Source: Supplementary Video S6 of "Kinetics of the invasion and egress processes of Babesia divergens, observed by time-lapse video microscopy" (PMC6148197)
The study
The authors film live Babesia divergens (Bd Rouen 1986 strain), an apicomplexan parasite, in asynchronous cultures in human A+ erythrocytes, to describe how the parasites enter and leave these cells.

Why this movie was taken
It is one of a set following infected erythrocytes that hold different parasite stages. The matching figure panel describes the stage as a paired pyriform (two attached pear-shaped sister cells); the caption does not say which erythrocyte in the field is the one of interest. Red is PKH26, a lipid dye labelling the erythrocyte plasma membrane; green is MitoTracker Green, labelling parasite mitochondria, so it marks parasites but not necessarily their full outline. The grey background appears to be the bright field channel, merged with the fluorescence in a single panel. Confocal microscope, 63x oil objective, cells in suspension at 37 °C and 5% CO2. One frame every 0.753 s; the printed clock runs from 0 to 30.12 s. No scale bar; uninfected erythrocytes average about 8.2 µm across.

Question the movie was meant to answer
What do the parasites do over this period, do any leave the host cell and if so when and where, and does the erythrocyte change in shape or size?

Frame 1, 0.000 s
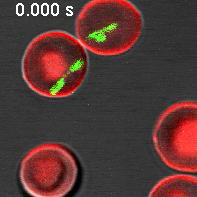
Two erythrocytes that touch each other each carry *Babesia divergens*, still enclosed by a continuous PKH26-labelled membrane; the other cells in view show no MitoTracker signal and serve as uninfected comparisons. From other work, *Babesia* soon loses the vacuole it enters in, grows directly in the host cytoplasm by feeding on haemoglobin, and divides by binary fission into two pear-shaped sisters joined at their narrow ends. The sisters eventually separate, become motile, breach the host membrane and invade new erythrocytes, probably within seconds to minutes.

The cell with two elongated mitochondrial signals, lying end to end across a gap with only a faint spot, best fits a paired pyriform. One sister's mitochondrion lies against the host membrane and the other's close to it, though whether they are still attached is unclear, since MitoTracker does not outline the parasites. In the neighbouring host, the mitochondrial signals form a narrow V, which could be a second pair at another angle.

The paired host keeps a round rim and a central patch of membrane signal, probably the biconcave dimple crossing the optical section; its neighbour lacks that patch, through altered shape, tilt or focal height. Neither host has visibly ruptured, so the movie starts before any egress from them and tests whether the sisters move, press on the membrane or escape, and whether the host deforms.

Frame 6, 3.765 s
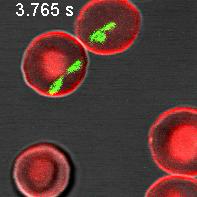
Neither host has released its parasites. Both still have closed PKH26-labelled membranes, and the sisters in the paired host keep their end-to-end arrangement, one still against the rim. Faint MitoTracker signal now nearly bridges the gap between them, but it varies from frame to frame. It fits sisters still held close at their narrow ends, without proving that they are joined; a slight tilt through the optical section could produce the same change. In the neighbouring host, the V has closed into a rounded signal with one arm, probably because the parasites shifted or turned slightly within the soft haemoglobin-filled cytoplasm.

The paired host stays about the same size, with only slight flattening of its rim away from the sisters. That is probably ordinary membrane flexing, as erythrocytes are very deformable, and not parasite pushing. Uninfected cells drift by up to roughly a micrometre, and two come into contact, so movement of whole cells here needs no parasite force. The two infected cells stay beside each other. So far, this looks like a resting pair, with no sign of motility leading to egress.

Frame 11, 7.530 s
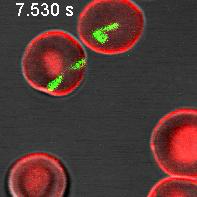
The paired host deforms abruptly, after about 3 s in which the pair hardly changed. Within the last 0.75 s, the sister that lay short of the membrane advances roughly half a micrometre, so its mitochondrial signal now reaches the rim. The gap between the sisters widens, with a few faint specks of signal across it. Beside the other sister's outer end the rim bends inward, and it also dips next to the advancing sister's tip. The central dimple patch shrinks too, so the whole host has probably changed shape or tilted.

Changes at both sisters' outer ends in one step suggest that the parasites have become motile and are loading the membrane, one pushing outward and the other perhaps attached and pulling it in. Passive buckling remains possible. PKH26 is weak at the advancing tip, but no MitoTracker signal lies clearly outside, so egress is not shown. The neighbour shifts slightly away and its V reopens, while its rim stays smooth.

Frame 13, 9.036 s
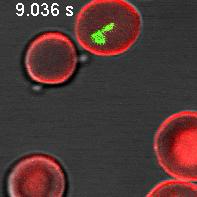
Both sisters now appear to leave the paired host, almost together and at separate sites, which makes passive buckling an unlikely cause of the earlier deformation. By 8.283 s their MitoTracker signals have dwindled to remnants at the rim. By 9.036 s the host interior has none, and two small bodies lie just outside, near where the outer ends had been. These are probably the parasites: they lack MitoTracker signal, most likely because they left the optical section, though vesicles are not excluded. Bleaching is unlikely, as the neighbour's signal persists.

The host loses its dimple patch, then its diameter shrinks by about a fifth and it becomes round. Its cytoplasm also lightens in bright field: its darkness against the medium is now about half the starting value, while the neighbour's is unchanged. A rounding cell that kept its haemoglobin should grow thicker and darker, so the membrane has probably become permeable and haemoglobin is escaping. In drug-induced *B. divergens* egress, the host likewise rounds up and shrinks as it is permeabilised (PMC12872469). The PKH26 rim stays continuous, so the membrane does not fragment; any breach is too small to resolve. The neighbour keeps its parasites and shape.

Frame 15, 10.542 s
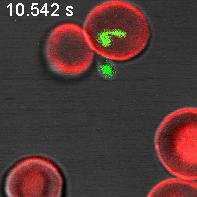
One sister is now clearly a free extracellular parasite, which strengthens the case for egress over vesicle shedding. At 9.789 s a MitoTracker-positive body lies in the cleft between its former host and the neighbour, where one small body had been. By 10.542 s it is clear of both membranes. It probably came from the paired host, because the neighbour keeps both its signals. It covers nearly 3 µm in 0.75 s while bystander cells barely shift, so active gliding is likely, though recoil or local flow could contribute. The second sister may still be at its exit side: a pale bright-field body without MitoTracker signal sits at the emptied host's rim in both frames, though it could be a refractile part of that rim.

The emptied host swings about 2 µm, mostly by 9.789 s, and again touches the neighbour. The parasite may briefly have bridged the two membranes and pulled on them, but this is a guess. The host's PKH26 rim stays continuous, but its interior keeps lightening and its bright-field edge fades, so it is probably still losing haemoglobin through a permeable membrane. Its slightly oval, blurred rim fits contact flattening or tilt. No invasion of the neighbour is visible.

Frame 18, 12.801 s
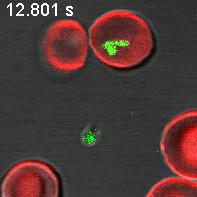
The freed sister keeps travelling away from both infected cells, reaching open medium about 9 µm from where it was last seen. It advances about 3 µm in each 0.75 s, roughly 4 µm/s, with one bend in its path. At this scale viscosity would stop recoil from egress almost at once, and bystander cells shift only about 1 µm in differing directions, so sustained active motility is now the best explanation, with local flow still possible. In *B. bovis* merozoites, gliding over a surface is blocked by actin drugs, as expected of an actin–myosin motor (PMC3323635), but no substrate contact is resolvable here. Its MitoTracker signal weakens at the end, probably because it is leaving the optical section.

The second sister probably stays with its former host: a pale bright-field body lies over the middle of that cell at 11.295 s and shifts toward the side facing the neighbour by 12.801 s, perhaps moving above or below the membrane.

The emptied host turns into a ghost. Its cytoplasm has lost about three quarters of its bright-field darkness and its bright-field outline has almost vanished, while the PKH26 rim persists; the neighbour stays as dark as before. This fits loss of most haemoglobin from a membrane that holds together. The ghost separates slightly from the neighbour and flattens on the facing side. The neighbour retains its V-shaped signal.

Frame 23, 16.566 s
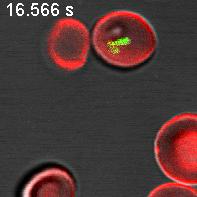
The freed sister has reached an uninfected erythrocyte. It keeps moving at about 4 µm per 0.75 s, and its MitoTracker signal recovers, so the earlier dimming was only brief. At 14.307 s it overlaps that cell's rim, little more than a micrometre from the border of the recorded field. By 15.060 s the parasite is no longer visible; at its speed and heading it may simply have left the field, or it may lie under the cell. The erythrocyte has jumped roughly 2 µm and then keeps shifting and tilting, while more distant bystanders move less, so the parasite may have pushed or tugged it. Attachment in *Babesia* precedes invasion, but neither stable attachment nor entry is shown.

The pale body over the emptied host, without MitoTracker signal, reaches that cell's edge, crosses the gap at 15.060 s and moves onto the neighbour. Its continuous path supports its being the second sister, outside the confocal section but visible in bright field. Whether it crosses over, under or into the neighbour is unresolved. One part of the V dims as that cell changes tilt, probably through focus.

The emptied host's cytoplasm is now almost as light as the medium, with only its PKH26 outline left clearly visible, so it is a ghost that has lost nearly all its haemoglobin.

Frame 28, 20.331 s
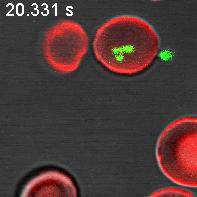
The second sister has crossed the neighbouring infected erythrocyte without invading it. Its bright-field body tracks over that cell at about 3–4 µm/s, reaches the far rim by 18.072 s and is outside by 18.825 s. It then nearly stops beside the membrane while its MitoTracker signal returns, so it most likely travelled above or below the cell, out of the confocal section, and came back into that section at the edge. This fits the missing sister, since the neighbour keeps both arms of its V and its size, arguing against egress from there.

The neighbour's rim puckers briefly as the parasite passes, and the parasite stays at the edge. Both fit gliding over the surface and then holding on by adhesins, though attachment itself is not resolved.

The emptied host's membrane dents progressively on the side facing the neighbour. That suits a flaccid ghost: with its haemoglobin lost it has little internal pressure or volume to hold a round shape, although tilt could contribute. Its PKH26 outline stays continuous while the interior matches the medium in bright field. The first sister stays unseen, so its fate is unknown.

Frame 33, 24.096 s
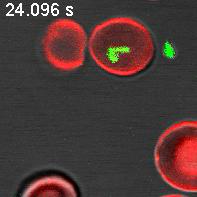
The second sister fails to invade and loses contact with the neighbouring infected erythrocyte. It comes against the rim at about 21.1–21.8 s, leaves a gap by 22.590 s, and now lies about 1 µm clear. A weak or short-lived contact fits best, so the earlier suggestion that it was holding on by adhesins is weaker. In other films of *B. divergens*, invading merozoites strongly deform the erythrocyte for several seconds before entry (PMC12872469); here the host rim is not drawn out or indented, and the parasite stays outside.

The parasite now moves only about 0.5–0.7 µm per 0.75 s, back and forth, far slower than before. Brownian motion could explain steps of this size, so directed motility has probably paused. Its mitochondrial signal turns from round to elongated, probably as the parasite rotates.

The neighbour shifts slightly toward the emptied host, nearly touching it, and keeps both arms of its V, so there is no egress there. The emptied host remains a small, indented ghost: its membrane outline persists, but its haemoglobin contrast does not return. The first sister is still unseen.

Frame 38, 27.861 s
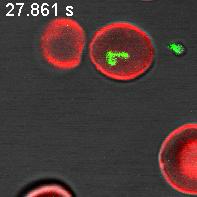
The second sister remains a free extracellular parasite and drifts in open medium without renewing its attack on the neighbouring infected erythrocyte. It moves away, opening a gap of about 3 µm by 25.6–26.4 s, then comes partway back, leaving roughly 2 µm. Each 0.75 s step is only about 0.5–1.3 µm and the direction reverses, so Brownian motion, perhaps with weak flow, could account for it. This supports the view that sustained motility has stopped, although brief active movements cannot be excluded.

The parasite also reorients: its elongated MitoTracker signal runs alongside the neighbour's rim at first, points toward it by 26.355 s, then turns oblique. The signal later shrinks and weakens while the bright-field body persists, so the parasite is probably tilting or leaving the optical section; loss of mitochondrial activity is not shown.

The neighbour keeps both arms of its V and its smooth outline, with no egress or invasion. The emptied host stays a small, dented ghost, its PKH26 outline continuous and its interior as light as the medium. The first sister remains unseen.

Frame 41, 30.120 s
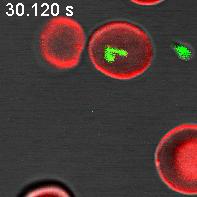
The second sister ends the movie as a free extracellular parasite, making no new approach to the neighbouring infected erythrocyte. It shifts slightly back, then outward, in steps of about 0.4–0.9 µm per 0.75 s, and the gap to that cell widens to roughly 2.5 µm. Brownian motion or weak flow could still account for this, as uninfected cells also drift. Its MitoTracker signal grows and strengthens again, which supports tilt or focus as the cause of the recent dimming, and not lost mitochondrial activity.

The emptied host remains small and dented about 21 s after egress and does not regain its biconcave disc. Its interior is still as light as the medium while the neighbour stays dark, so it ends as a haemoglobin-depleted ghost bounded by a continuous PKH26 membrane. Whether the breaches ever resealed cannot be told, since they were never resolved and no leakage dye was present. The neighbour keeps its two-armed parasite signal and smooth rim.

Overall, both sisters probably left one host by 9.036 s at separate sites. No invasion is shown, and the first sister's fate remains unknown.

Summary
*Babesia divergens* divides inside the erythrocyte into paired sisters that must breach the host membrane to reach new cells. Until about 6.8 s the pair lies nearly still, end to end. At 7.530 s one sister advances to the rim and the PKH26-labelled membrane bends near both outer ends, probably under parasite force. By 9.036 s the host holds no MitoTracker signal and two small bodies lie outside at separate sites. The host loses its dimple, shrinks in diameter by about a fifth and rounds up. Its bright-field darkness halves by 9.036 s and is almost gone by about 16.6 s, while its PKH26 outline stays continuous: it becomes a haemoglobin-depleted ghost.

One sister crosses open medium at about 4 µm/s, probably by active motility, and meets an uninfected erythrocyte at 14.307 s near the border of the field before disappearing from view. The probable second sister passes over or under the emptied host and then the infected neighbour, emerges by 18.825 s, slows and loses contact by 22.590 s. It then shifts back and forth and is still free at 30.120 s. The neighbour keeps its parasites and its dark cytoplasm throughout.

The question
The movie answers most of it. Egress of at least one sister is clear. Exit of both, at separate sites near their outer ends, is very probable between 7.530 and 9.036 s, as the authors' legend also states. The frames at 8.283 and 9.036 s show the host emptying; those at 10.542, 12.801 and 18.825 s show free parasites. The breach itself is not resolved. The host clearly changes: it deforms at 7.530 s, is smaller and rounder at 9.036 s, loses its bright-field contrast over the next several seconds, and is dented from about 20 s to the end. Tilt and focus prevent a volume measurement. No invasion is shown, and the first sister's fate is unknown.

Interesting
The sisters leave within about two frames of each other, at separate sites. One permeabilisation event could act on both: in *B. divergens*, parasites in permeabilised erythrocytes become motile only when calcium is present outside (PMC12872469). Timing is fairly certain, the cause a guess. Faster volumetric imaging with a calcium reporter and a dye that enters only leaky cells would test whether leakage precedes motility.

The emptied host rounds to roughly 6.5 µm, fades in bright field and later dents, yet its membrane never fragments. Loss of haemoglobin through a permeable membrane explains the fading and the floppiness; focus and tilt may contribute, but the neighbour does not fade. Why it contracts while leaking, and whether it ever reseals, is open. Volumetric PKH26 imaging with impermeant dyes added at different times would show area, volume and resealing.

The second sister passes an infected erythrocyte at about 3–4 µm/s, then stalls without invading. Infected cells might be poorer targets, or its motile capacity might be spent; one parasite cannot separate these, so confidence is low. Tracking many freed parasites among infected and uninfected cells, with and without actin inhibitors, would help.

